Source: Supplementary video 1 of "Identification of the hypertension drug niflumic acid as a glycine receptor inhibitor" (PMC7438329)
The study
The authors expose wild-type zebrafish embryos to about 1,000 approved drugs and pharmacologically active molecules, touch them and watch how they move, looking for compounds that may act on glycine receptors. Candidates are then tested by electrophysiology on zebrafish and human glycine receptors expressed in Xenopus oocytes.

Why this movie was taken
It is the negative control for the drug-treated embryos. One wild-type embryo, 48 h post-fertilization, in 1% DMSO (the drug solvent) with no drug, is touched on the tail with forceps. Single-panel greyscale view through a dissection microscope; no fluorescent marker. The methods give a high-speed camera at 200 frames per second, while the figure legend mentions 100 Hz movie frames; the real interval between frames in this file is not stated. No clock or scale bar is visible in the frames supplied.

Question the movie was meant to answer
How does an embryo without drug respond, if at all, to a touch on the tail, and what do its body and trunk do?

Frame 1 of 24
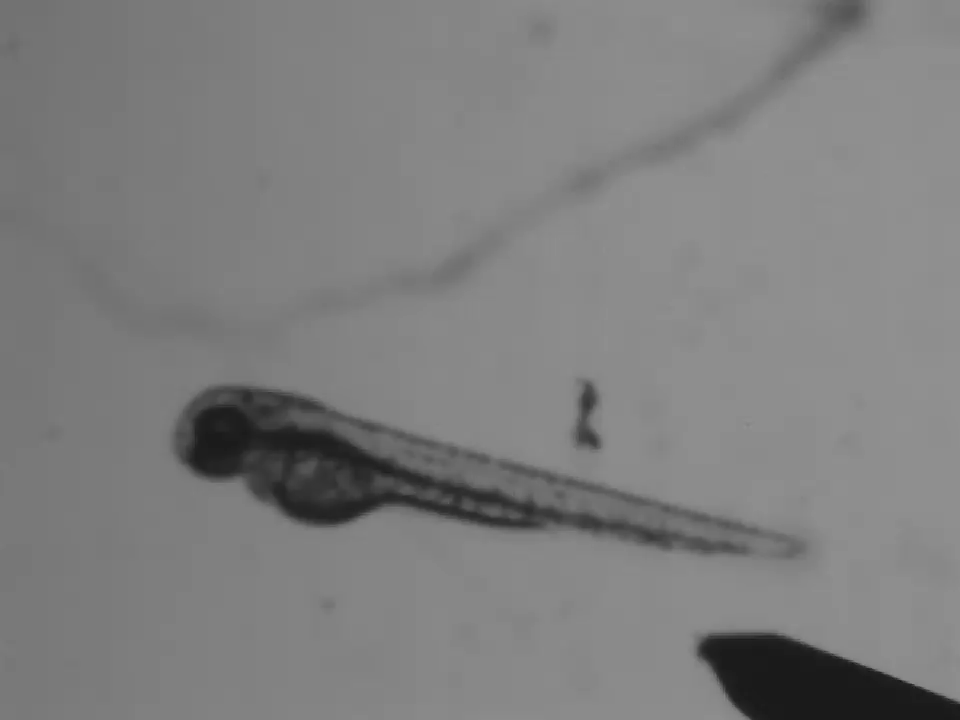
The system is the touch-escape circuit of a 48 h zebrafish embryo, in its drug-free state. From other work, touch on the tail excites Rohon-Beard neurons, mechanosensory cells whose endings lie in the skin. They drive spinal interneurons and, through the hindbrain, reticulospinal neurons including the Mauthner cells. Descending and local glutamatergic input then fires motor neurons on one side, and the segmented axial muscle there contracts. Commissural interneurons release glycine across the midline, and glycine receptors open chloride channels that silence the opposite motor pool, so one side shortens while the other relaxes. Alternation between sides turns this into swimming. When glycine receptors are blocked, both sides contract together and the trunk shortens instead of bending, so this embryo sets the baseline for that comparison.

At present the embryo is at rest. It lies on its side, with the pigmented eye, the yolk and its extension, and melanophore stripes in profile, and its trunk is straight to the tail tip, showing no sustained one-sided contraction. The forceps are still clear of the tail, so the skin has probably not yet been stimulated. Quiet is expected, as spontaneous coiling has largely faded by this age; one frame cannot exclude slight movement.

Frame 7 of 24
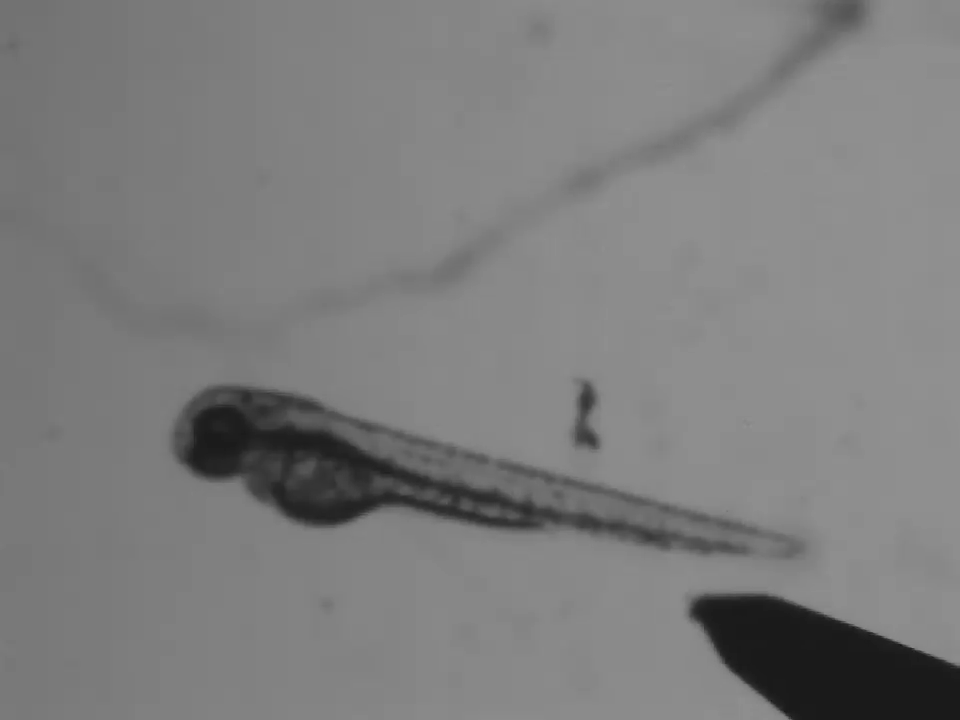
The touch-escape circuit stays silent as the forceps close in on the ventral side of the tail, a gap of water still separating them from the skin. Head, yolk and tail tip hold their positions and the trunk stays straight throughout, so the axial muscle makes no visible contraction on either side. This strengthens the earlier reading of rest, though the unknown frame interval means it may cover only a fraction of a second.

The approach itself, slow at first and then faster, does not trigger escape. That fits what is known from other work: visually driven startle generally appears about a day later, and Rohon-Beard endings respond to deformation of the skin. The lateral line is only beginning to function at this age, and the water pushed ahead of the forceps is probably too weak a stimulus. Motor pools on both sides therefore probably remain below threshold, awaiting contact; stillness alone says nothing yet about glycinergic inhibition.

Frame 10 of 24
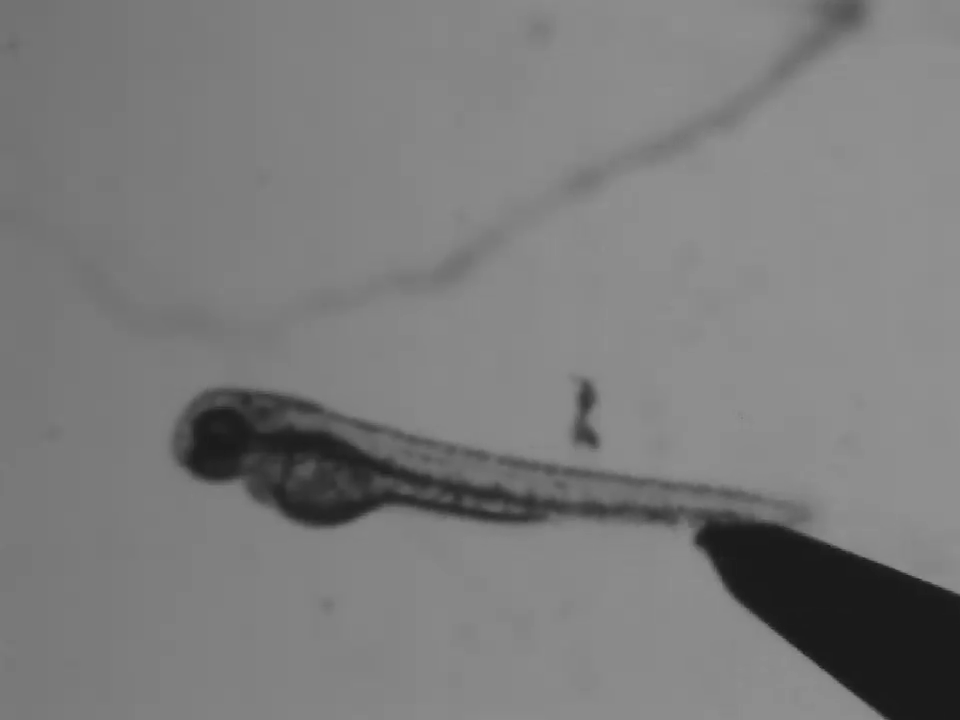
Touch now reaches the skin, and the tail yields passively before the escape circuit produces any visible movement. The tail begins to lift while a narrow clear gap still seems to separate its pigmented edge from the forceps. The transparent ventral fin fold probably fills that gap and takes the first load. The forceps then press against the tail and push it dorsally, so the trunk curves gently while head and yolk stay almost in place.

This curve is probably not muscle contraction: it follows the forceps and lies in the dorsoventral plane, whereas left and right axial muscles mainly bend the body sideways. The trunk does not visibly shorten either.

Rohon-Beard endings in the stretched skin and fin are probably firing now. In other work, the motor response follows touch within milliseconds to tens of milliseconds, so the lack of a bend may only reflect this delay; glycinergic inhibition remains untested.

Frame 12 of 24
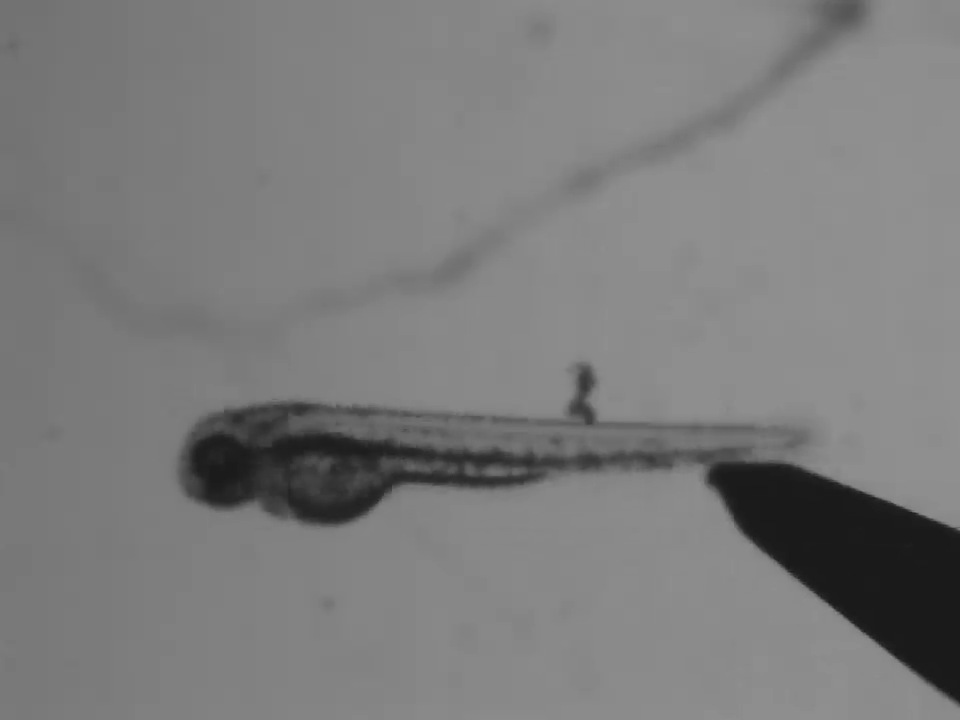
The embryo now swings as one stiff body around its yolk region, and there is still no clear sign that the escape circuit has recruited muscle. At first the tail alone gives way, rising step for step with the forceps, and the trunk bends dorsally over them. Then the head drops abruptly, by about a third of an eye diameter, as the tail rises, and the trunk straightens again. The notochord, a rod of turgid vacuolated cells in a tight sheath, may explain this: it could store the bend elastically, then spring back and carry the push forward to the head.

In this last step, however, the tail rises further than the forceps travel, by roughly a quarter to a half, although the push itself has not sped up. The forceps alone therefore do not account for the movement. Elastic recoil or the first axial muscle contraction must add to it, and the frames do not separate them. No C-bend appears. Because the embryo lies on its side, a left or right bend would point toward or away from the viewer and show first as shortening. Any change in body length here is too small to count, so neither one-sided contraction nor bilateral shortening is yet established.

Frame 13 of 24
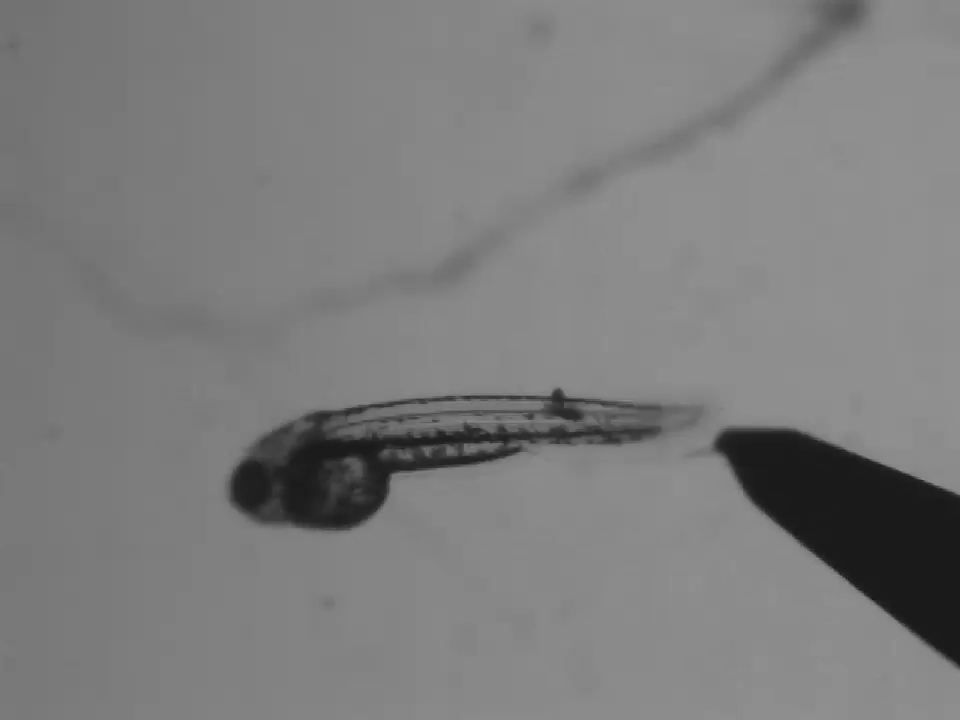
The escape circuit has now recruited axial muscle, and the embryo makes its first clear active response. Seen in profile, the body loses roughly a quarter of its length as the tail pulls off the forceps and the head tucks toward a yolk that hardly moves. The forceps pushed the tail dorsally, so they do not readily explain withdrawal along the body axis.

The shortening is probably a left or right bend seen nearly end-on. The head and tail lose more length than the mid-trunk, the trunk does not clearly thicken, and the eye looks smaller, as if the head had turned. The body also seems to roll. Bilateral contraction should shorten the trunk more evenly and thicken it, though one view cannot exclude it.

If this is a bend, motor neurons are firing on one side while commissural glycinergic neurons probably silence the other. Re-extension followed by alternating bends would support this.

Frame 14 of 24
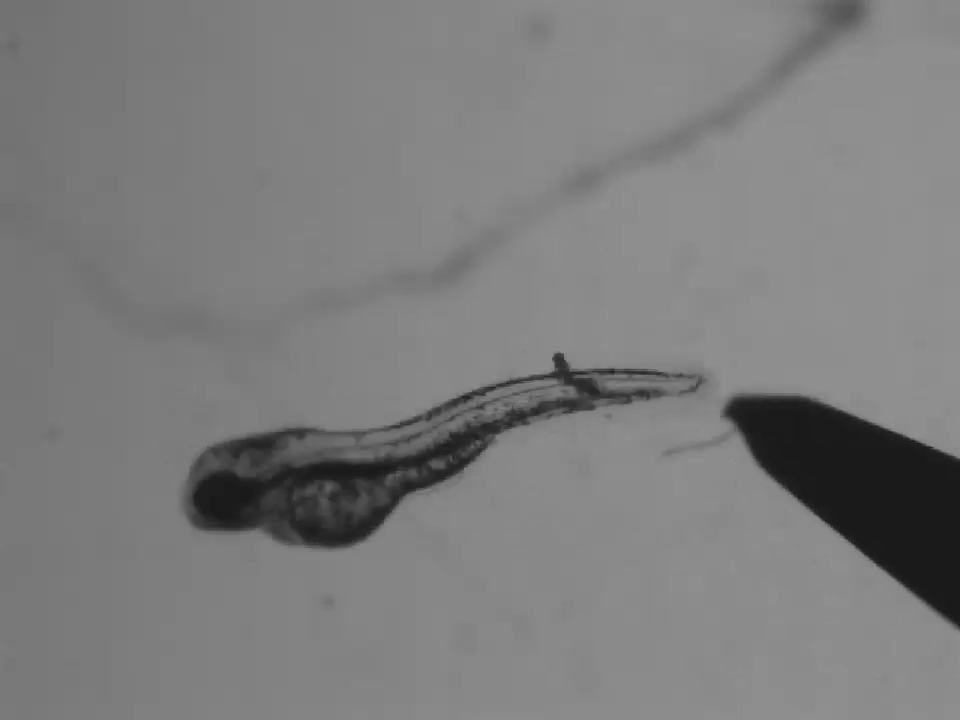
The escape circuit has now moved beyond its first contraction: the embryo partly re-extends and its trunk takes on an S-shape. The head reaches forward by about 7% of body length while the yolk stays in place and the tail tip, without moving back, lifts dorsally. Projected length recovers from about three quarters to just over four fifths of its resting value, so the body is unfolding mainly at the head end, has barely swum forward, and is still bent in depth. The tail end, blurred before, is now sharp, as if it had returned to the focal plane. This supports the earlier reading of a sideways bend seen nearly end-on, although relaxation after bilateral shortening could also restore length.

The S is probably active, since the forceps no longer touch the tail: the anterior trunk curves one way and the tail the other. If the embryo has partly rolled, these may be left and right bends now visible in projection. Opposite sides would then be contracting at different levels, as when motor activity travels from head to tail. That would fit commissural glycinergic inhibition keeping the sides out of phase. Notochord recoil may help the extension, and repeated alternation is still not shown.

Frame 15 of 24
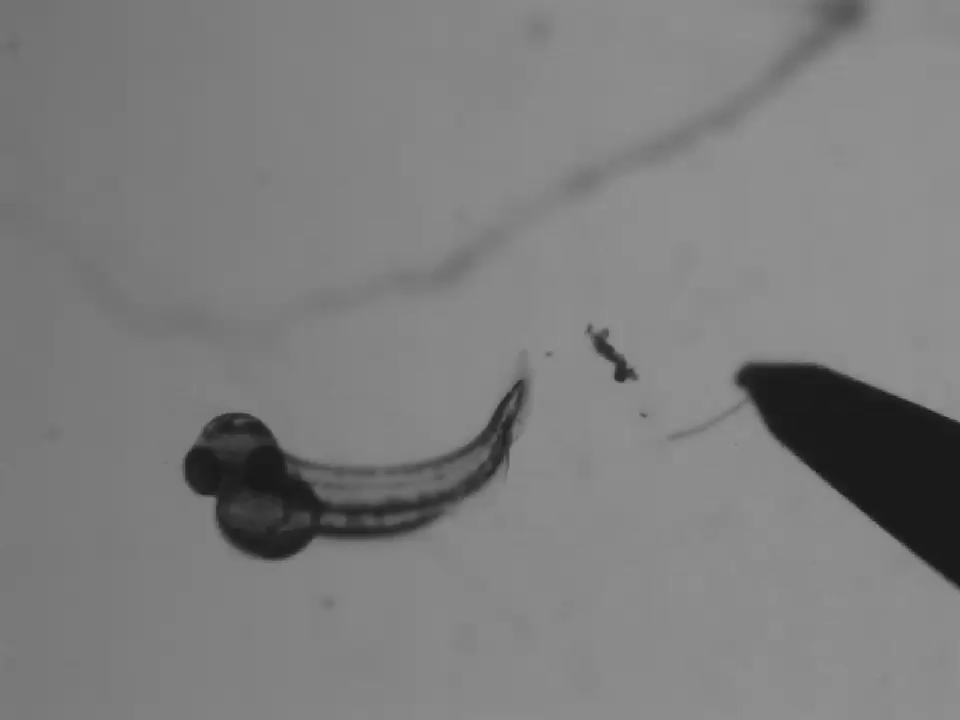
The embryo bends strongly again without being touched, and this bend is clearly sideways. Both eyes now flank the head, as in a face-on or back-of-head view, while the mid-trunk, with notochord and yolk extension, remains near profile. The head has therefore turned relative to the trunk, which a whole-body roll or equal contraction of both sides would not readily produce. One-sided contraction of the anterior axial muscle is the best explanation, with commissural glycinergic neurons probably holding the opposite motor pool silent.

The tail also sweeps up into a hook well clear of the forceps. It looks narrow and twisted, so the hook is probably a lateral bend seen in projection. The apparent one-third loss of length is mostly foreshortening.

Bend, extension and renewed bend suggest that the spinal circuit is cycling, but whether the side has switched cannot be read. The yolk has moved forward, perhaps the first propulsion.

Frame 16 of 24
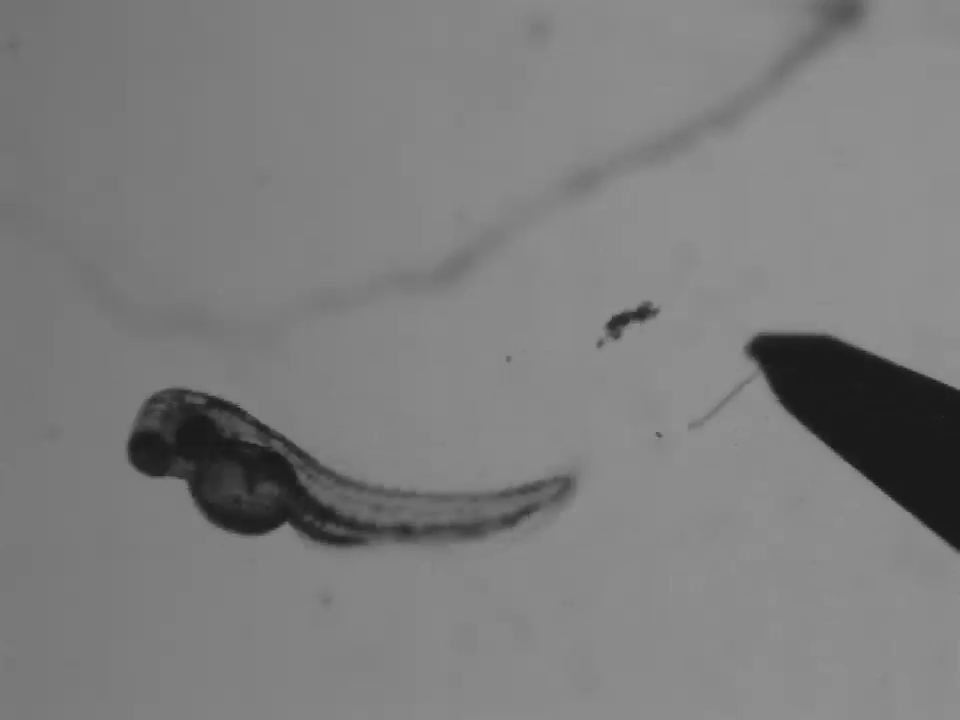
The embryo releases its second bend and extends again, so the escape now repeats its bend-and-extend sequence without further touch. The tail hook opens into a shallow curve, the head reaches forward, and the body regains about half of the projected length it lost in the previous bend, still roughly a quarter short of its resting length. The forceps are well clear, so axial muscle and recoil of the notochord must do this. Such quick recovery argues against a sustained contraction of both sides, even though it is incomplete.

The trunk is S-shaped again: it arches over the yolk, then curves the opposite way toward the tail. Both eyes still show but sit closer together, so the head has probably begun to turn back toward profile. Opposite sides may be active at different levels as the motor wave travels tailward, with glycinergic neurons keeping them out of phase; the twisted body still hides which side is contracting.

The yolk advances by less than a tenth of body length, while the tail tip moves backward. Most of this movement is therefore unfolding, with modest propulsion. Cycles may be missed between frames.

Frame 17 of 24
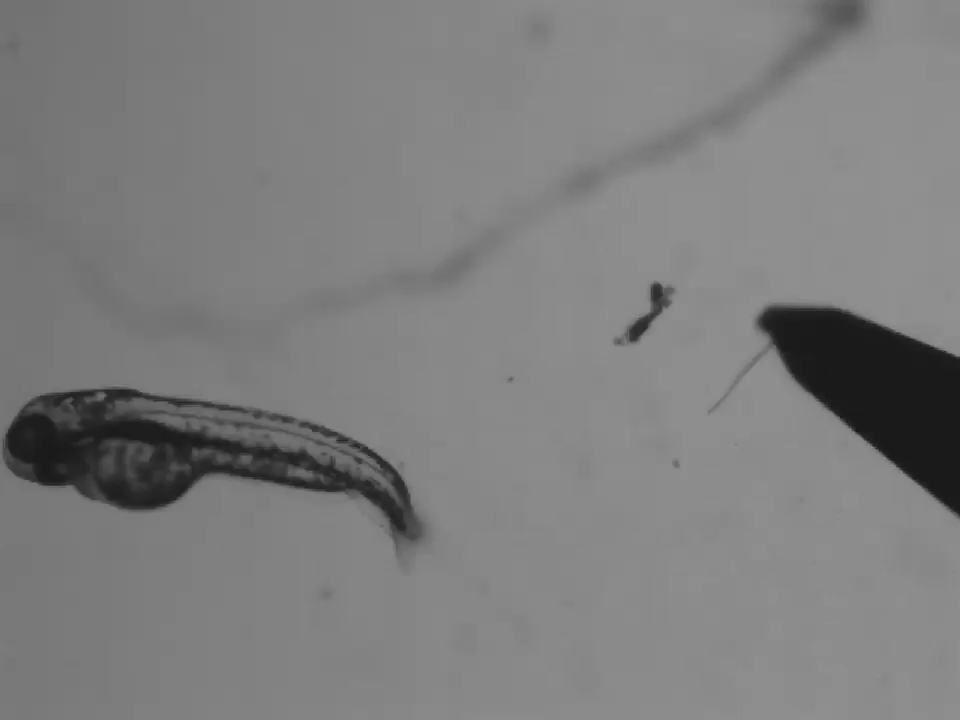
The escape has now become swimming: the embryo carries its whole body forward instead of mainly unfolding. The yolk, least affected by bending, advances about a sixth of the resting body length, and head and tail tip both move the same way. The forceps are far behind, so axial muscle must supply the thrust by pushing the tail and fin fold against the water.

The head and anterior trunk have come back close to profile and nearly straight, while a strong bend now sits near the tail. Its curve is opposite to the one in the previous frame. This fits one-sided activity travelling tailward and changing side, with commissural glycinergic neurons probably silencing each motor pool in turn. The body has also rolled, however, so the reversal could partly be projection.

Forward travel with a long, relaxed-looking trunk weakens the alternative of simultaneous bilateral contraction, which would produce little thrust. One reversal is too few to give a tail-beat period.

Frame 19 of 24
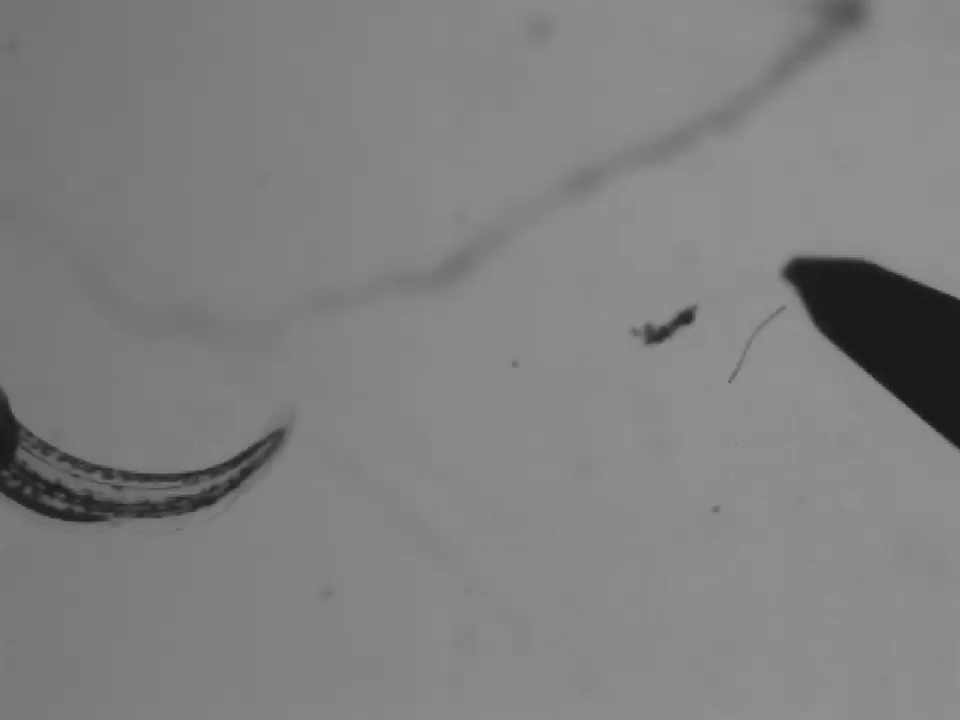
The embryo keeps swimming under its own power and carries its head, then most of its yolk region, out of view. First the ventrally curved tail unfolds backward as the yolk moves forward by about an eighth of body length, leaving a long, shallow S in which the anterior trunk already curves dorsally. Then the tail swings dorsally into a smooth hook and follows the body forward, while the level where the yolk extension ends advances by a little over a fifth of body length.

The curve has reversed through an intermediate S, with the new bend in the trunk before the tail, which strengthens the reading of a bend travelling tailward as the two sides take turns. Axial muscle probably contracts on one side while commissural glycinergic neurons quiet the other, then the roles switch. A rolling trunk could still exaggerate the reversal, and left and right remain unidentified. A dark structure beside the dorsal trunk might be the head turned back, as in the earlier dorsal hook, or yolk displaced by roll.

Lost length is no longer readable, but reversal with thrust argues against sustained bilateral contraction.

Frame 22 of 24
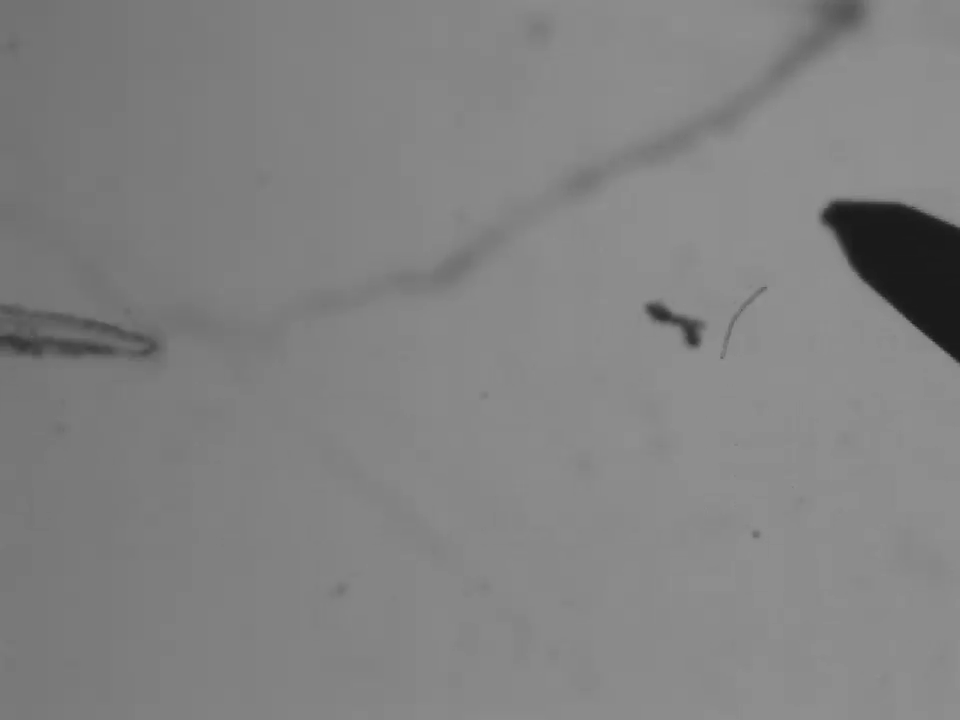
The embryo is still swimming, and its tail passes through another reversal. The dorsal hook gives way to an S, with the bend in the trunk opposite to the one still held in the tail. The new bend then reaches the tail and curls it sharply the other way, before the tail straightens and trails behind the body. A bend appearing first in the trunk and then in the tail is good support for a head-to-tail wave of axial muscle contraction. Motor pools on the two sides probably fire in turn at each level, with commissural glycinergic neurons quieting the opposite side. Roll still prevents naming left or right.

The tail has now reversed about every two frames since the second bend, so one full beat takes about four frames. That would be near 25 Hz at the legend's 100 Hz, or 50 Hz at 200 frames per second; in other work embryos swim at about 30 Hz from 36 h (PMC4925712), so the slower rate is likelier.

The length of tail still in view falls by about half while debris near the forceps barely shifts, so the embryo is propelling itself rather than drifting. The straight tail argues against lasting contraction and is probably mid-stroke.

